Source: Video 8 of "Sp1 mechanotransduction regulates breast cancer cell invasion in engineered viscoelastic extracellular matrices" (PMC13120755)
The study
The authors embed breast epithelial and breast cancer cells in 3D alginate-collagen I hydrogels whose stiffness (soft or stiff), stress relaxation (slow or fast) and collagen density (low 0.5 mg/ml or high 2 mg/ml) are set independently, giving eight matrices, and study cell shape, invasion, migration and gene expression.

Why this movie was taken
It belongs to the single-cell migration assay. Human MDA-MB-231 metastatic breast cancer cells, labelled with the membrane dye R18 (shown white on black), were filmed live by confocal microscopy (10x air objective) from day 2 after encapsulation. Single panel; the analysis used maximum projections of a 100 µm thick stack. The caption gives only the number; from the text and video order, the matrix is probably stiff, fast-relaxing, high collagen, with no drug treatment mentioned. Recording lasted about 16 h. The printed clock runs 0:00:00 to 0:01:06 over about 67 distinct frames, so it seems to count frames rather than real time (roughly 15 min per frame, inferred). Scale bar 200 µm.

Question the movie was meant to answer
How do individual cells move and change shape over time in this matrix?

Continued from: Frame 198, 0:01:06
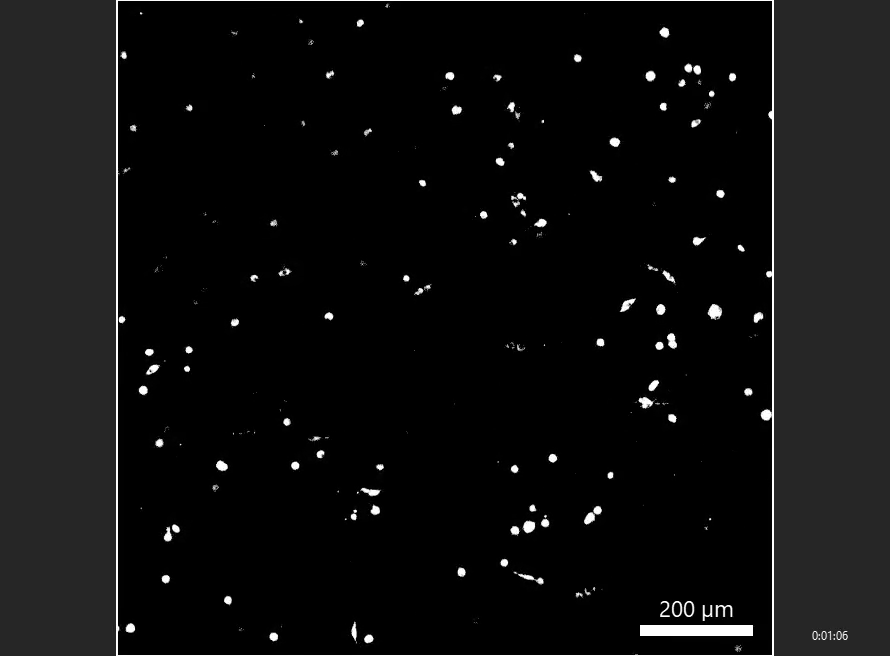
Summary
These MDA-MB-231 cells move by probing. In other 3D matrices, such cells extend actin protrusions, grip collagen through integrins, then pull with myosin. Here R18 shows the membrane, so grip and force are inferred. At the start, most cells are round and a minority are polarised. By 0:00:06 (about 1.5 h, inferred) processes are being lost, regrown or exchanged between ends, and this continues throughout. Two of the longest, lost between 0:00:13 and 0:00:21, vanish within one frame step while the body stays put, consistent with lost grips and recoil.

Advance is rare and short. The bottom cell moves its body about 30 µm into its process by 0:00:28, then stretches further until about 0:00:41 and stalls with its rear knob fixed. A lower-centre cell shifts 25–30 µm between 0:00:41 and 0:01:06. A round far-left cell moves about 10 µm near 0:00:45 by filling a side lobe, without a long process. One early excursion of about 20 µm is undone. Some processes last for hours without travel, so lost grips cannot be the only brake; the mesh probably resists passage of the body more than of thin processes. Work in plastic alginate-basement-membrane gels fits this: protrusion and migration have different requirements there [PMC6175826].

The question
The movie answers it well for shape and partly for movement. At any time about a quarter of the cells are elongated, and about half of those tracked become clearly elongated at some point, often for an hour or less (0:00:00, 0:00:13 and 0:00:28 differ). Displacement is small: after drift correction, about 90 tracked cells end a median of 4 µm from where they started, and only about one in ten passes 14 µm (about 16 h, inferred). Cells that stay elongated longer tend to end farther away (rank correlation about 0.4), although reshaping itself shifts a cell's centre. Shape change thus favours travel but does not ensure it. The same measurement on Video 7 gives about half the cells elongated and a median of 8 µm, and on Videos 5 and 6 roughly 10–17% and 1–2 µm, so this movie is intermediate among those four; their matrices are not confirmed here. Projection hides motion in depth, and dim cells such as the upper-centre strand are hard to follow. Without fibre images and matched gels, it cannot show which matrix property limits movement.

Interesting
First, one right-hand spindle keeps nearly the same diagonal axis and position in frames from 0:00:00 to 0:01:06, despite bending and changing its ends. A fibre bundle or gel channel may store its polarity. The observation is firm, the cause a guess; collagen reflection imaging with fibre cutting would test it.

Second, the bottom cell keeps going along one path, and late in the movie its thin front comes within about 10 µm of a round neighbour without visibly touching it. It may be exploiting a local track, or attracted to that cell. The persistent direction is fairly certain, attraction weak. Imaging beads and collagen while inhibiting MMPs or myosin would separate track-making from pulling.

Third, I saw no unambiguous division among roughly 100 cells in about 16 h, and their number stayed near 100, although this line's culture doubling time is commonly 1–2 days. The best candidate, a right-hand cell that split into two lobes near 0:00:46, had merged again by about 0:00:50. Confinement may delay division, or it may be missed: in collagen, over a quarter of these cells stay elongated through mitosis [PMC4872764]. Confidence is low; H2B and FUCCI reporters across the eight gels would test it.

